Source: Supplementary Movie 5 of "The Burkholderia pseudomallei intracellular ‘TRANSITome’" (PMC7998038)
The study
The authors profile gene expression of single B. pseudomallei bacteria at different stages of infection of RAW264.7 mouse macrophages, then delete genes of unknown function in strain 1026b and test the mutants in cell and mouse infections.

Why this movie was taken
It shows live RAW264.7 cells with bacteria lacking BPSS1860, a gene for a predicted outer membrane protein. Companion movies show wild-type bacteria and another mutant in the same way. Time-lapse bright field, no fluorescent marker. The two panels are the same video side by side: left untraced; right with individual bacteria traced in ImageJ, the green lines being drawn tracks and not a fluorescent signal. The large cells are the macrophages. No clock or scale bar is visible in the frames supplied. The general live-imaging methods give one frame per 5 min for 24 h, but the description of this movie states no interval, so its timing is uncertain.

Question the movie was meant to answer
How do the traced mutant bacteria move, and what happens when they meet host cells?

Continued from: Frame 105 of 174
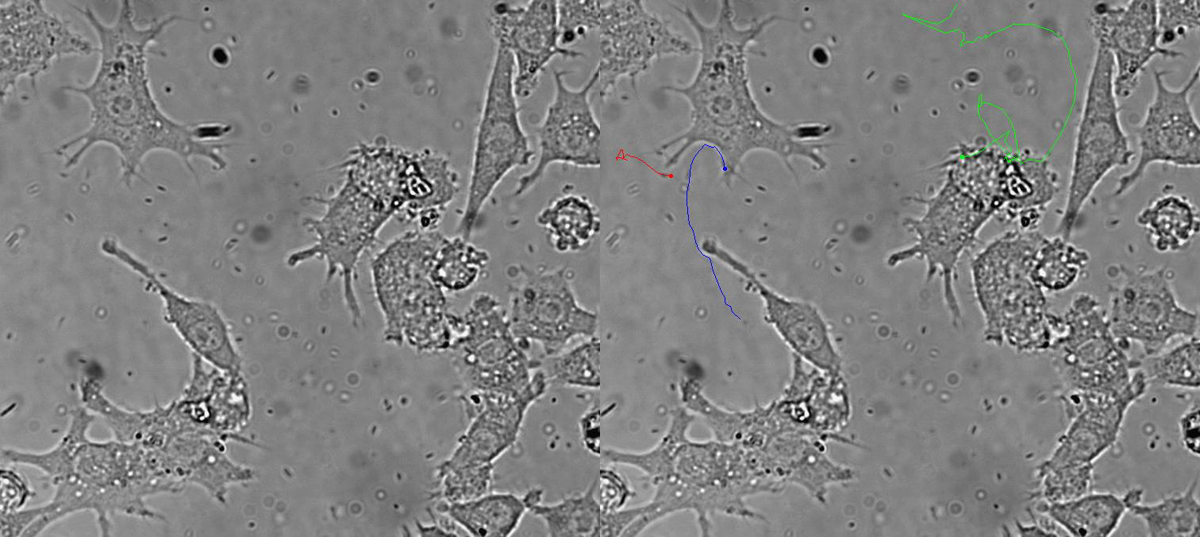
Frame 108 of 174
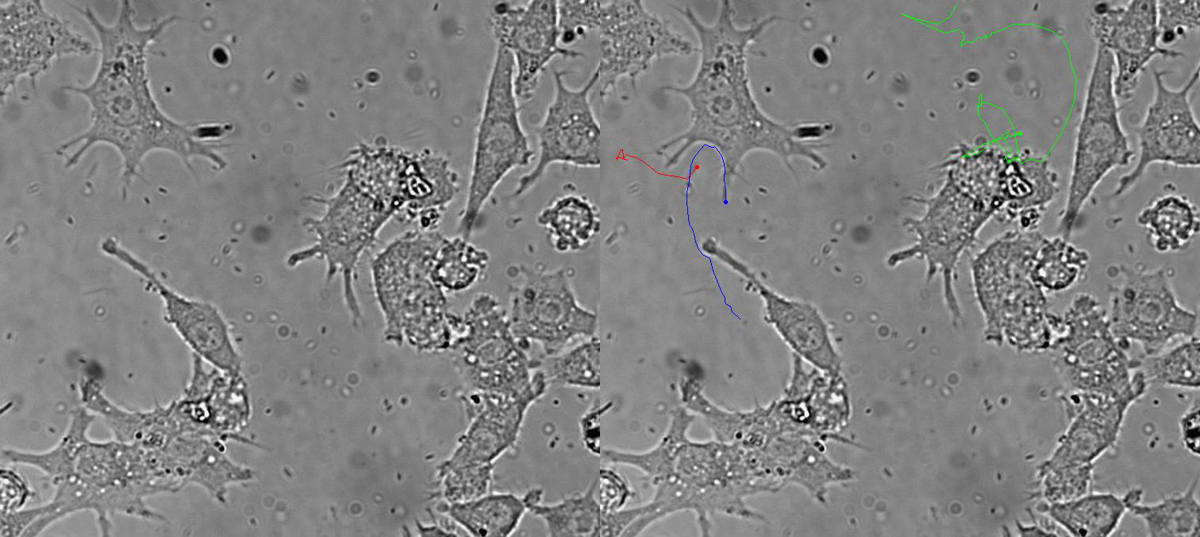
Three mutants move in three directions at once, which is hard to explain by bulk flow and fits independent flagellar swimming. The first reverses sharply at the fringe of the vacuole-containing macrophage and runs back past its own earlier path into open medium, at roughly two to three body lengths per frame. Its shortening steps there now look like the lead-up to a reversal, so any drag or adhesion from the fine protrusions was too weak to hold it.

The second clears the process of the star-shaped macrophage and continues straight into open medium at a steady pace of a little over a body length per frame, no slower than along the edge. It does not bend back once the edge stops guiding it, which supports steric deflection rather than attraction.

The third advances slowly past the process tip, then turns sharply toward the recess the second has just left. A reversal or deflection could cause that turn; contact is not clear. The macrophages still form no visible cups.

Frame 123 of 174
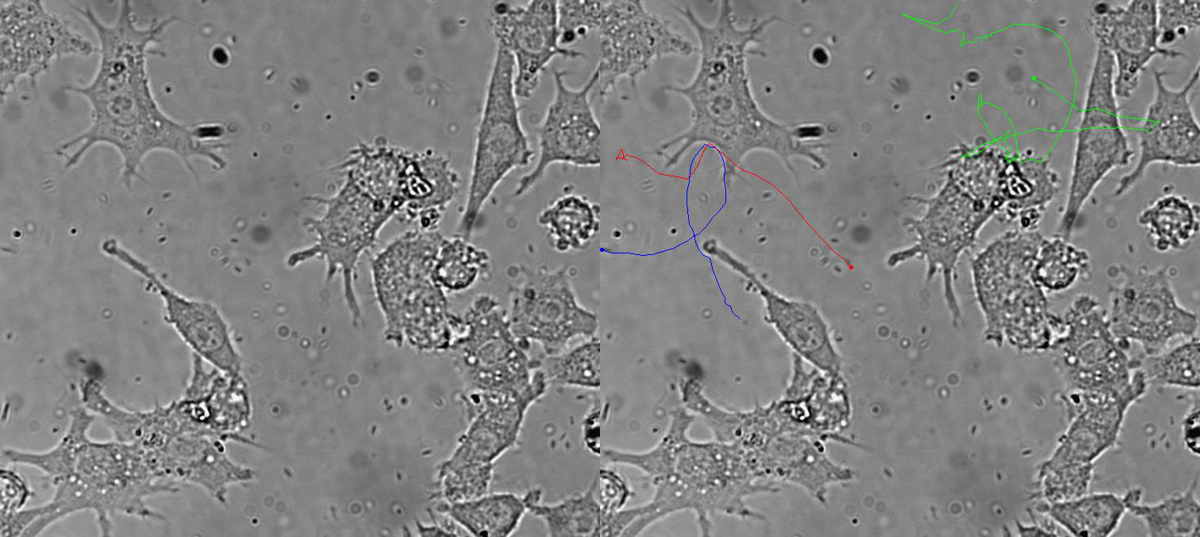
The first mutant crosses two macrophages and comes back without being held, so overlap with a host cell is not evidence of uptake here. It runs straight across the spindle-shaped macrophage onto its neighbour, slows and reverses sharply, then recrosses the spindle-shaped cell into open medium. It is probably swimming over the cells' upper surfaces. Actin-driven movement inside them is unlikely, because the bacterium passes each cell border without stopping or pushing out a membrane protrusion.

The second mutant curves back after all, correcting my reading of a straight exit: it loops past the elongated macrophage's process tip, crosses its old path and heads for the open edge. A steady turn in one direction fits swimming near a surface better than attraction to a cell. The third touches the star-shaped macrophage's recess, follows its edge outward, then runs smoothly toward the vacuole-containing cell, so it is clearly motile.

No macrophage touched by a traced bacterium visibly ruffles or forms a cup. Without wild-type tracks, these brief contacts cannot be attributed to BPSS1860 loss.

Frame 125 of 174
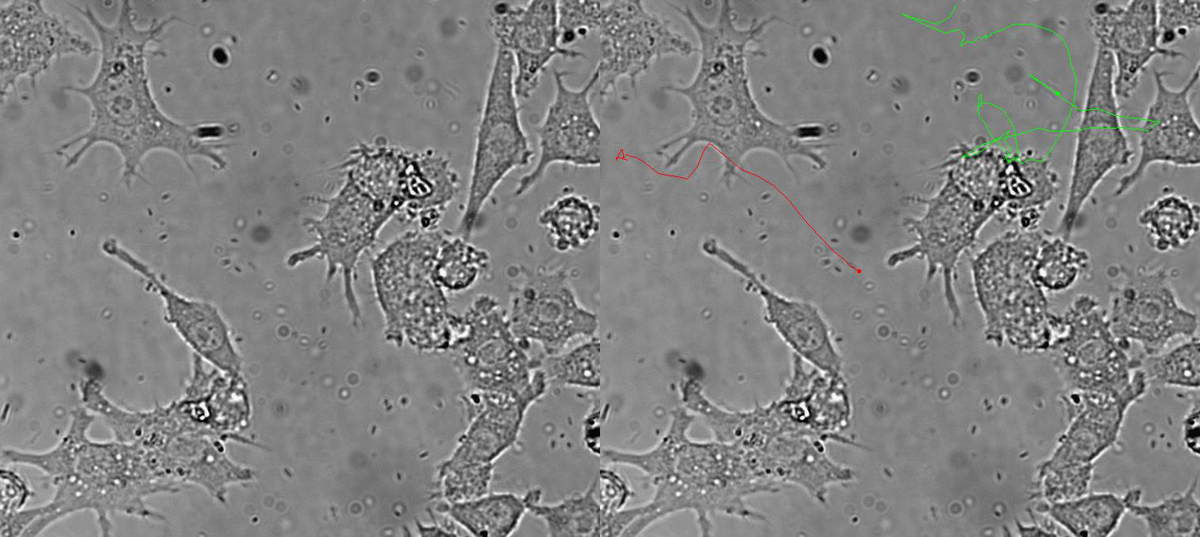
The first mutant appears to reverse again in open medium, with no host cell touching it. It barely moves for one frame, then doubles back almost along its own path toward the spindle-shaped macrophage, covering nearly four body lengths in one step. A faint streak along this line in the untraced view fits a bacterium moving fast enough to blur. A near-stop followed by straight backtracking again suggests switching of flagellar rotation, independent of host contact.

The third mutant also pauses, well short of the vacuole-containing macrophage, then advances about a body length in nearly its previous direction. Its pause therefore did not become a reversal or lasting adhesion.

The second mutant's track disappears after reaching the open edge, most likely because it swam out of view; its last recorded path ends without uptake. Macrophage shapes are unchanged, and two frames add nothing about what BPSS1860 does.

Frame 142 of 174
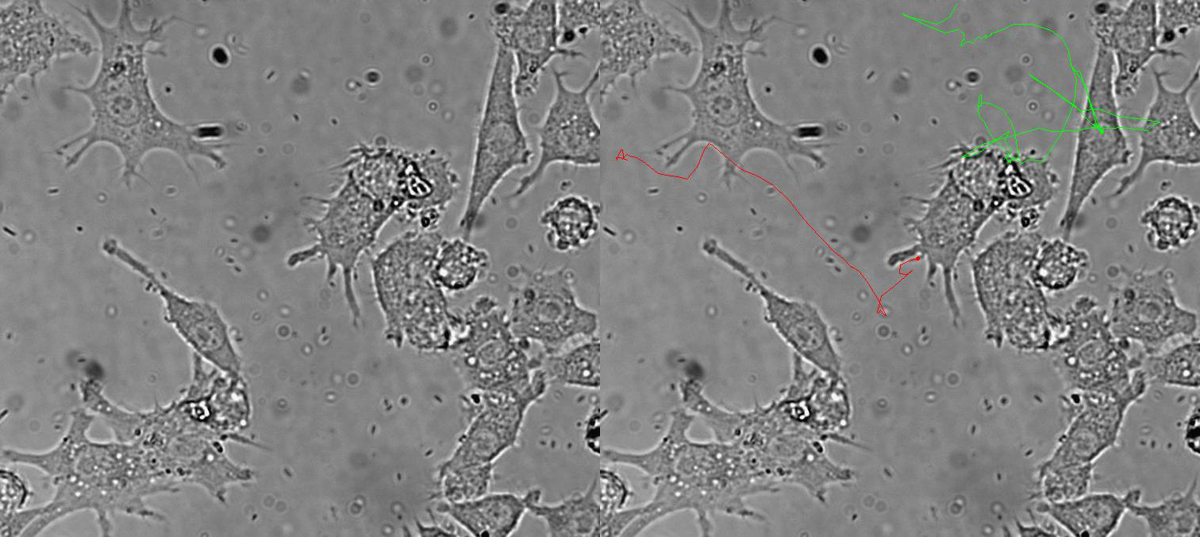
The first mutant swims onto the spindle-shaped macrophage, off it and back on, so it is neither engulfed nor firmly held. It runs onto the cell and dithers within a body length or two for several frames. It then shoots up and out across the cell's long flank into open medium, lingers just outside for a few frames and darts back over the same border, covering more than four body lengths in one step, to nearly the same spot. The dithering could be frequent motor reversals near the surface, or brief adhesion that lets go. Crossing the border both ways, with no protrusion pushed out, shows that this bacterium was on or over the macrophage, not in a phagosome.

The third mutant runs past the tip of the vacuole-containing macrophage's blunt process, hovers in open medium, then doubles back in a fast, straight run toward that cell. After another short reversal, it turns along the blunt process toward the recess at its base. Pausing and reversing before contact again suggests host-independent switching, with chance reorientation rather than demonstrated attraction bringing it there. Whether the recess traps it or merely deflects it is not yet clear.

Neither macrophage forms a visible cup.

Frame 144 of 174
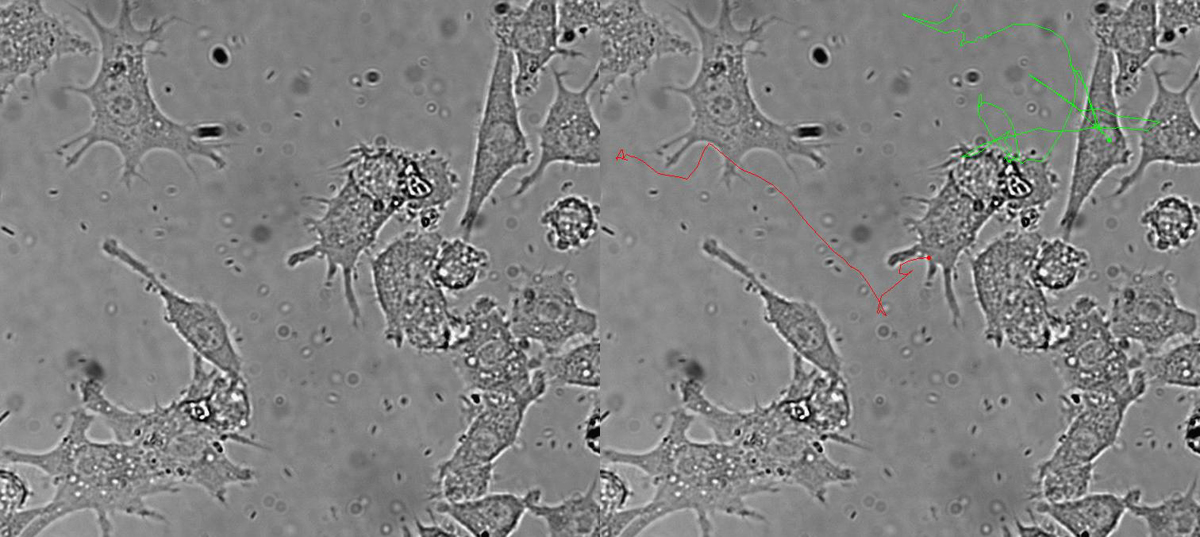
Both traced mutants have slowed against host cells but are still moving, so neither is firmly anchored. The third leaves the spot where its turn ended and advances about a body length further into the recess, along the blunt process to where it joins the body of the vacuole-containing macrophage. Its position marker drops out for one frame, perhaps because the bacterium was hard to see against the cell edge, so the timing of that step is uncertain. Following the edge inward fits steric guidance into a corner, where early adhesion would be hard to tell from trapping.

The first mutant creeps down the spindle-shaped macrophage in two steps, each shorter than a body length and in nearly the same direction. That suggests slow swimming with drag at the cell surface more than random jiggling. Actin-driven movement inside the cell can be slow too, but two steps with no visible entry are poor grounds for it.

Neither macrophage forms a cup or ruffle.

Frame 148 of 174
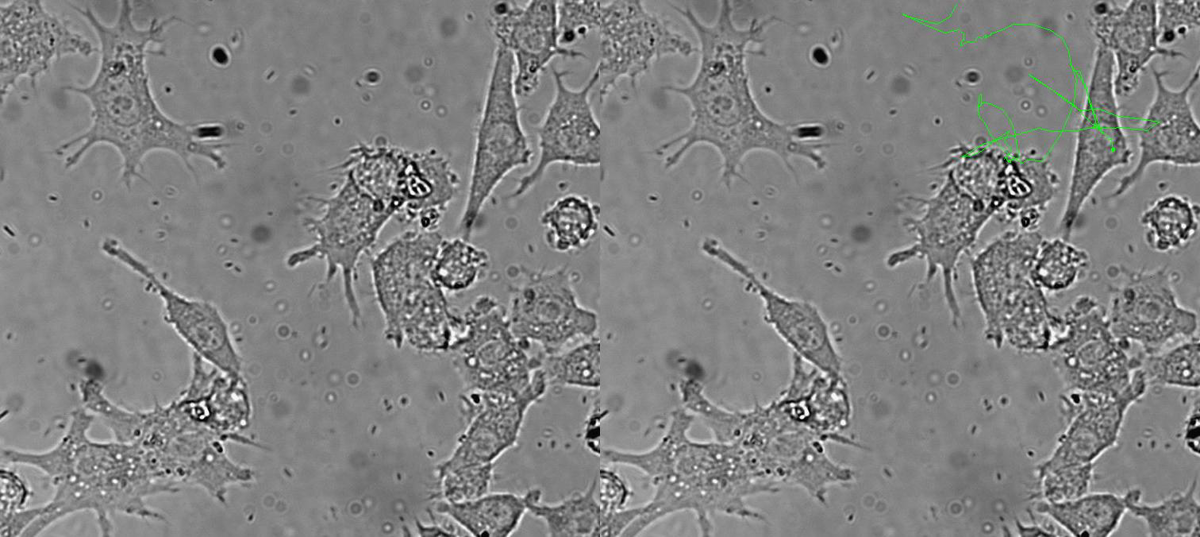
The third mutant is not trapped in the recess of the vacuole-containing macrophage: it crosses the cell body in three steps, advancing about two body lengths, then roughly one, then further again. It ends near the far side, by the gap to the next cell. The recess therefore neither held it nor turned it back, so steric guidance into the corner no longer explains its whole approach. Its quick, nearly straight passage over the margin, with no visible pause for engulfment, fits swimming across the upper surface. A fresh phagosome or actin-driven movement in the cytosol should be slower.

Its track then disappears. The bacterium may have become invisible against the granular cytoplasm or left the focal plane, or tracing may simply have ended, so this is not evidence of entry.

The first mutant is not marked for two frames on the spindle-shaped macrophage, then reappears almost where it was and moves on by about a body length. A short pause against the surface is likely, so brief adhesion remains possible, but what it did while unmarked is unknown. Neither macrophage forms a visible cup.

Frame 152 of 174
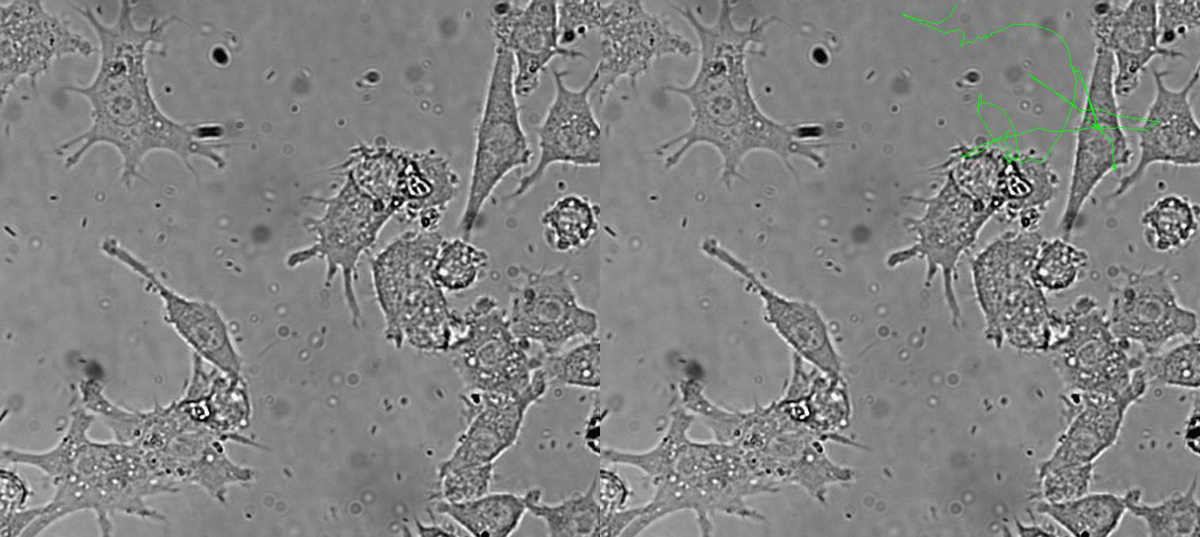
The one mutant still traced is coming to a near-stop at the edge of the spindle-shaped macrophage. It heads straight toward the cell's tapering end, but its steps shrink from about a body length to less than half and then to a small creep, ending where the flank narrows. This steady loss of speed in one direction does not look like Brownian jiggling. Drag or early adhesion at the cell margin could cause it, but so could the slowing that has preceded this bacterium's reversals.

Stopping at the border is less easily explained by free swimming over the upper surface, since the bacterium crossed this cell's borders earlier without stopping. It could now be under the cell or inside it, but no protrusion or cup forms there, and bright field cannot show its depth. Its earlier releases argue against calling this capture unless the hold lasts. The third mutant's track does not return, so its fate stays unknown.

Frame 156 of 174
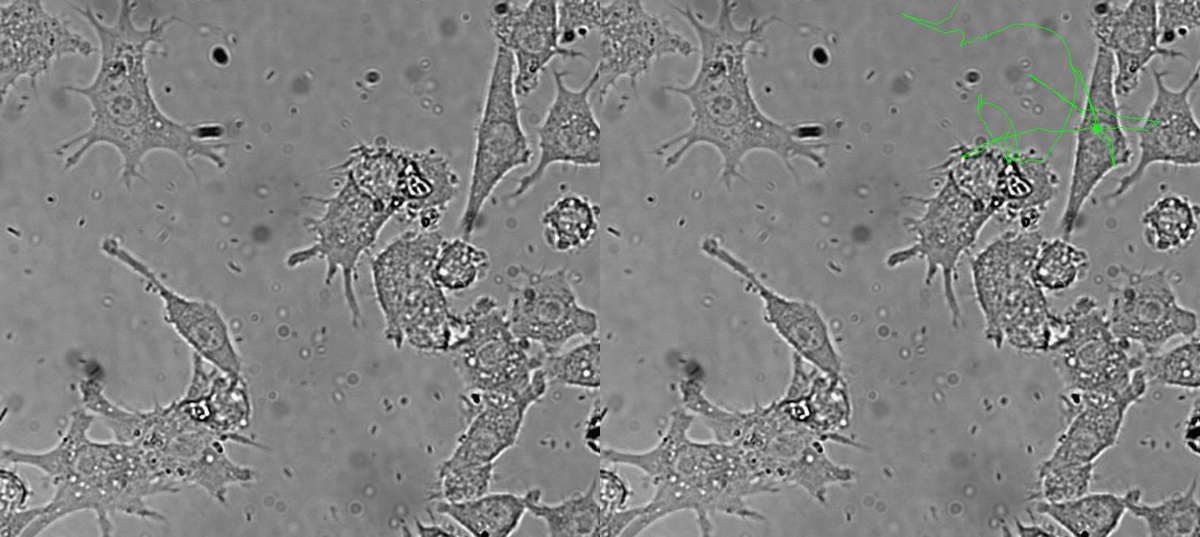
The mutant bacterium was preparing to reverse, not being captured, so my suggestion of early adhesion at the spindle-shaped macrophage's edge is weakened. It turns back at once and retraces much of its approach at a steady pace of about a body length per frame, ending where it dithered earlier. Stop, reversal and steady return fit a flagellar motor switching its rotation. Actin-driven movement is a poorer fit, since an actin tail pushes from one pole and does not usually back a bacterium along its own path.

The turn came right at the cell border and the bacterium has stayed within the outline, which could mean it is confined beneath or inside the macrophage. One turn is weak evidence, though, because it has also reversed in open medium and crossed this cell's borders freely. Its return to the same spot could be chance or a local surface contact. The macrophage margin still forms no cup or ruffle.

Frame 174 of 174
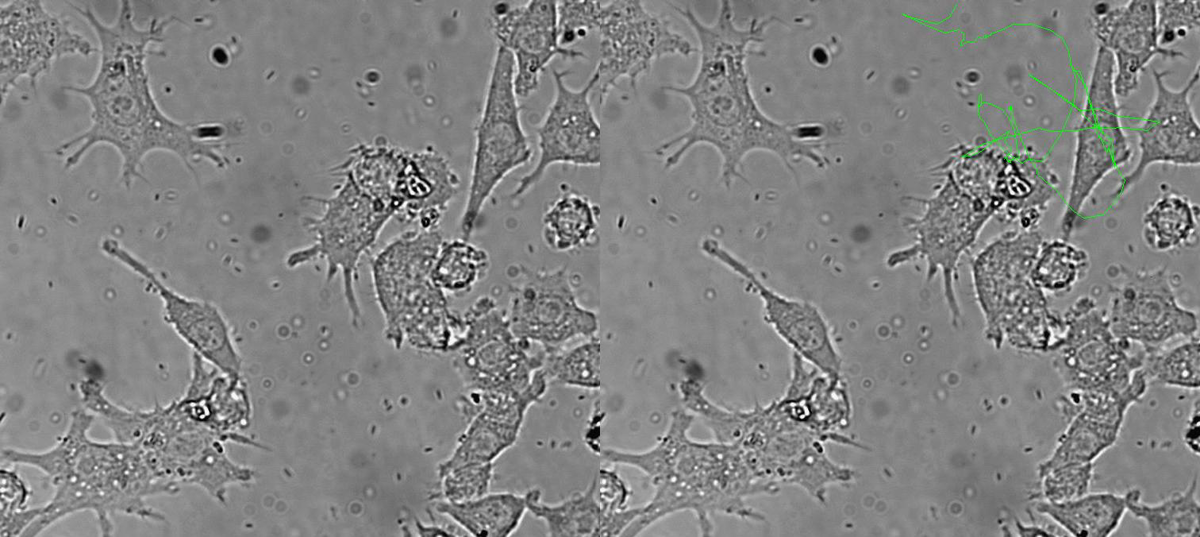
The mutant bacterium swims free of the spindle-shaped macrophage, so my suggestion that it was confined beneath or inside that cell no longer holds. It heads back down to the flank, hesitates, then crosses the border close to where it stopped before, in a single step of about three body lengths, with no protrusion forming. It arcs around the cell's tapering tail, crossing the thin end, at one to two body lengths per frame. Such a smooth curve fits flagellar swimming near a surface; actin-driven movement would not continue through open medium.

The bacterium then returns to the upper margin of the vacuole-containing macrophage, skirts it and leaves within a few frames, ending in open medium. This repeated touch-and-go suggests weak or no stable adhesion.

Across the movie, bacteria lacking BPSS1860 swim, reverse and meet several macrophages with no demonstrated uptake, though the third mutant's fate is unknown. The protein is thus dispensable for motility; whether its loss reduces attachment depends on comparison with wild-type tracks. Most macrophages hardly change shape, and a rounded one only swells blebs and a thin flap, far from the tracks; this still favours a short elapsed time, too short to judge later infection.

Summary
Macrophages capture bacteria that stay in contact long enough to be engulfed, while flagellated B. pseudomallei swim to them. Here the BPSS1860 mutants made contact repeatedly without demonstrated capture. In frames 1–24 many rods only turned and drifted by Brownian motion, while a few swam. By frame 30 the first traced mutant was probably swimming; it reversed in open medium by frame 36, skirted the spindle-shaped macrophage by 58 and reached the vacuole-containing one by 64–66. It left, returned by 88 and rested there about twelve frames. The second skirted one macrophage's process and entered another's recess by 102, left along its edge by 105 and disappeared at the field's edge by 125. The third zigzagged, then ran toward the vacuole-containing macrophage, crossed its outline and was lost by 148. The first swam on, off and back onto the spindle-shaped cell (frames 126–142), stayed until about 159, then swam free and ended in open medium by 174. Macrophage shapes barely changed, apart from a rounded cell that blebbed. That, and the small Brownian steps of resting rods, suggests seconds to a minute or so for the whole movie rather than 5-min intervals, though clock times are unknown.

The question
The movie answers this partly. Movement is clear: the traced mutants make smooth arcs and runs, pauses and sharp reversals (frames 30–58, 108, 123–125), in different directions, probably by flagellar swimming. Losing BPSS1860 therefore does not abolish motility. Encounters are mostly brief: bacteria follow margins, slow, cross cell outlines both ways and leave (58–66, 88–108, 123, 137–141, 156–174). No phagocytic cup, uptake or host damage is demonstrated, but the third mutant's fate after 148 is unknown, and bright field cannot show depth or firm adhesion. In the companion wild-type movie, two of four traced bacteria stay on macrophages from their arrival to the last frames, over a hundred frames, and the other two stay for tens of frames or more before leaving. That contrast fits the authors' caption that the mutant is unable to attach, and their later listing of BPSS1860 among surface attachment factors (PMC9884982). The contrast is suggestive only: few bacteria were traced, perhaps chosen for their behaviour, the wild-type macrophages are rounder, and the frame intervals are unstated and may differ.

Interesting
First, the mutants pause and reverse without touching cells (frames 36, 125), and so does an untraced rod (49–57). Motor switching may help them leave corners and search anew. I am fairly confident of the reversals, less of their cause. Fast imaging of labelled flagella, with chemotaxis-signalling mutants, would test this.

Second, bacteria follow macrophage edges and revisit the same cells (58–64, 88, 102–105, 174). In Salmonella, near-surface swimming with transient stops occurs on host cells without the adhesins or chemotaxis tested (PMC3406100), so these touches may be the stage before adhesion, with BPSS1860 needed for the next. I am moderately confident of guidance; the returns may be chance, and the missing step is a guess. Comparing dwell times of wild-type, deleted and complemented bacteria on live cells, fixed cells and inert obstacles would separate these.

Third, most rods drift and tumble while a few swim (1–58), and the first mutant zigzagged for about thirteen frames before its long run (37–50). Bacteria may switch between resting and swimming, leaving a reserve that later reaches cells. Confidence is low, since the resting rods could be dead or lack flagella. Longer tracking with a viability and a flagellar label would test it.

